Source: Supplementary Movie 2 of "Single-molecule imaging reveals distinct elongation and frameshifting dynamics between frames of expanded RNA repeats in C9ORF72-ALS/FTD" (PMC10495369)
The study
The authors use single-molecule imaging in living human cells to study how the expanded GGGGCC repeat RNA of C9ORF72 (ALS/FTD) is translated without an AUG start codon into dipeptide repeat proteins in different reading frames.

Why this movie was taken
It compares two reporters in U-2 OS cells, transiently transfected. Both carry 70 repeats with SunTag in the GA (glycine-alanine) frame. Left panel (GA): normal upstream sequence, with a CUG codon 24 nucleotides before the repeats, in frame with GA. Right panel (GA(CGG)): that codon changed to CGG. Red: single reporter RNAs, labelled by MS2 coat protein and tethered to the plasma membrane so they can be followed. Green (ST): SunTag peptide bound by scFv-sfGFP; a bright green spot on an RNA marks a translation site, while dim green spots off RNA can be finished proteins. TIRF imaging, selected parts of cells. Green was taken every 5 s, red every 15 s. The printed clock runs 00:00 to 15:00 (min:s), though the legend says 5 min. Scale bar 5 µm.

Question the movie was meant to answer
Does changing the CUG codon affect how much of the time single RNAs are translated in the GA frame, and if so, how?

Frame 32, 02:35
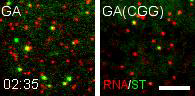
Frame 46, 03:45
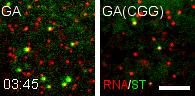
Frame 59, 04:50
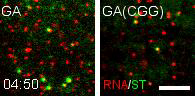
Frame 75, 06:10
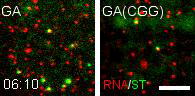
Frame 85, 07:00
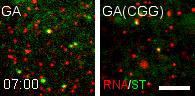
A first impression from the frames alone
Two nearly identical sawtooth rounds on one RNA, as a single ribosome or tight convoy would give. Seen: SunTag ramps up over about 2-3 min from 01:45 and is lost in one step by 06:55. It ramps up again from about 07:25 and is lost in one step by 13:15, with RNA signal at or near the place throughout. The two rounds last about 5 and 6 min with a gap of about half a minute. Established: a ribosome crossing an epitope array raises signal gradually, holds it while it translates downstream sequence, and drops it at once on termination, whereas a dispersed polysome should decay in steps. Inference: each 'active period' on this RNA may be one ribosome transit or a short convoy rather than a sustained initiation-competent state. The fraction of time translated would then depend partly on elongation or termination time, not only on initiation at CUG. Display saturation could hide intermediate steps.

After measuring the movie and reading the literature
One RNA translated twice, perhaps by single ribosomes
On one ALS repeat RNA the new-protein signal twice climbs for about three minutes, holds, and vanishes within five seconds, as a single ribosome passing through would do, although the number of ribosomes could not be measured directly.

A ribosome crossing a SunTag reporter should leave a ramp, a hold and a sudden loss when its chain is released; a spread-out polysome should go dark in steps. The first reader saw the single-passage shape twice on one RNA, and the pixels agree: 2 of 2 rounds, one site, one cell. How many ribosomes made each round was not measured, because the movie is display-clipped and has no identified mature-protein standard.

The site lights from 01:45 and goes dark between 06:50 and 06:55; it relights by about 07:20 and goes dark between 13:10 and 13:15. After refitting without clipped pixels, both losses still take the whole signal in one 5 s frame, about ten times frame-to-frame noise. The RNA spot stays, though it weakens after the second loss, and neighbours do not change. The rounds are similar, not identical: 270 and 340 s from 20% signal, plateaus 272 and 287.

Two results favour one ribosome. Four green spots with little RNA signal read 191-280, so the plateau is 1.0-1.5 such spots. In Movie 1, seven of 13 scored tracks have the same shape, with a median length of 235 s; the paper's speed and ORF lengths predict about 240 s for SunTag plus AID, assuming both reporter designs share them.

Several results go against it. A brighter site, E, also goes dark in one frame while its RNA stays, so one-step loss does not prove one chain. The seven Movie 1 plateaus range from about 170 to 280 and some sag before loss. Six of the 13 do not fit, two tracks fall by half first, and other sites stay lit for 15-23 min. I therefore put one ribosome per round at about 70% for this site and 55% for the seven Movie 1 rounds, with a tight convoy as main rival. Slow release is possible but untested. Nothing here shows that active periods in general are single passages, or tests the CGG mutant.

The source plots similar ramps and losses (Figs. 1d,e, 2e) but reads time translated as initiation. Yan et al. 2016 already described the behaviour, with protein calibration, on a weakly initiated mRNA. What remains new is the same shape on repeat RNA without an AUG, and a modest caution for Fig. 1f. Raw intensities with a protein standard, and a longer frame after SunTag, would decide it.

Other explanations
1. Tight convoy of 2 or more ribosomes terminating within 5 s (about 20%). For: clipping hides amplitude; site E is brighter and also lost in one frame; 1.3-1.5 times the dimmer reference spots is not excluded. Against: no intermediate step in either round.
2. Dispersed polysome or sustained multi-ribosome burst (about 4% here). Against: should decay in steps. It fits elsewhere: Movie 1 tracks 28-149 and 190-281 fall by about half first, as in Fig. 1e.
3. Slow termination or stalled chain (about 15%, compatible with one ribosome). For: broken-stick plateau 155-180 s against about 70-80 s for AID if SunTag is about 580-600 codons (inference). Against: scFv binding lag and clipping also distort the rise and plateau; not separable.
4. RNA loss, focus, bleaching or splice (about 3%). Against: red persists, neighbours unchanged, no frame-difference jump at either loss. Red does weaken after the second loss.
5. Mature protein landing and leaving (under 3%). Against: landing would be abrupt.
6. Two different RNAs in turn (about 3%). Against: positions agree within 1 px.

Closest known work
Nearest: PMC4889334 (Yan et al., Cell 2016), opened. Same: membrane-tethered RNA, 24xSunTag, U2OS cells, weakly initiating Emi1 5' UTR; signal rises, plateaus and is abruptly lost after 6-8 min; plateau equals one mature protein; 3 codons/s; explained as single ribosomes. Differs: a canonical, poorly initiated mRNA, and a proper protein calibration that is lacking here. What is left as new: the same shape on GGGGCC-repeat RNA translated without AUG (2 rounds here, 7 in Movie 1).

PMC13090027 (eLife 2026), opened by keyword. Same: SunTag bursts, mature-protein calibration. Differs: efficiently translated reporters, several ribosomes per active period (up to about 12), periods of 10-15 min.

PMC10495369, the source, opened: same data, no single-ribosome reading found.

Other search hits were read only as titles and openings; none described single-ribosome rounds in repeat translation.

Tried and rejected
Clipped-pixel Gaussian fit: loss stays one step. Drift, red persistence, neighbours, frame differences: no artefact at the losses. First drift script failed on a library argument.

Movie 1 has a view jump at frame 282, so tracks starting or ending at 279-283 were excluded. I took the 30 longest of 40 tracks, which biases towards long rounds. Of 13 scored, 7 are clean. The six others: 51-258 (bright, irregular, little red), 56-249 (about 18 min), 33-197 and 28-149 (automatic values meaningless; 28-149 half-drops), 139-242 (570 s, ends dim with red falling), 51-122 (385 s, rise only 30 s, one-frame loss). Excluded 190-281 also half-drops.

Sites C and D stay lit for all 15 min, and Movie 1 sites for up to 281 frames (23 min). CGG panel sites start lit or stay lit and have their own display scale, so give no clean test. No negative control with known multi-ribosome loss was traced (Movie 7 only viewed).

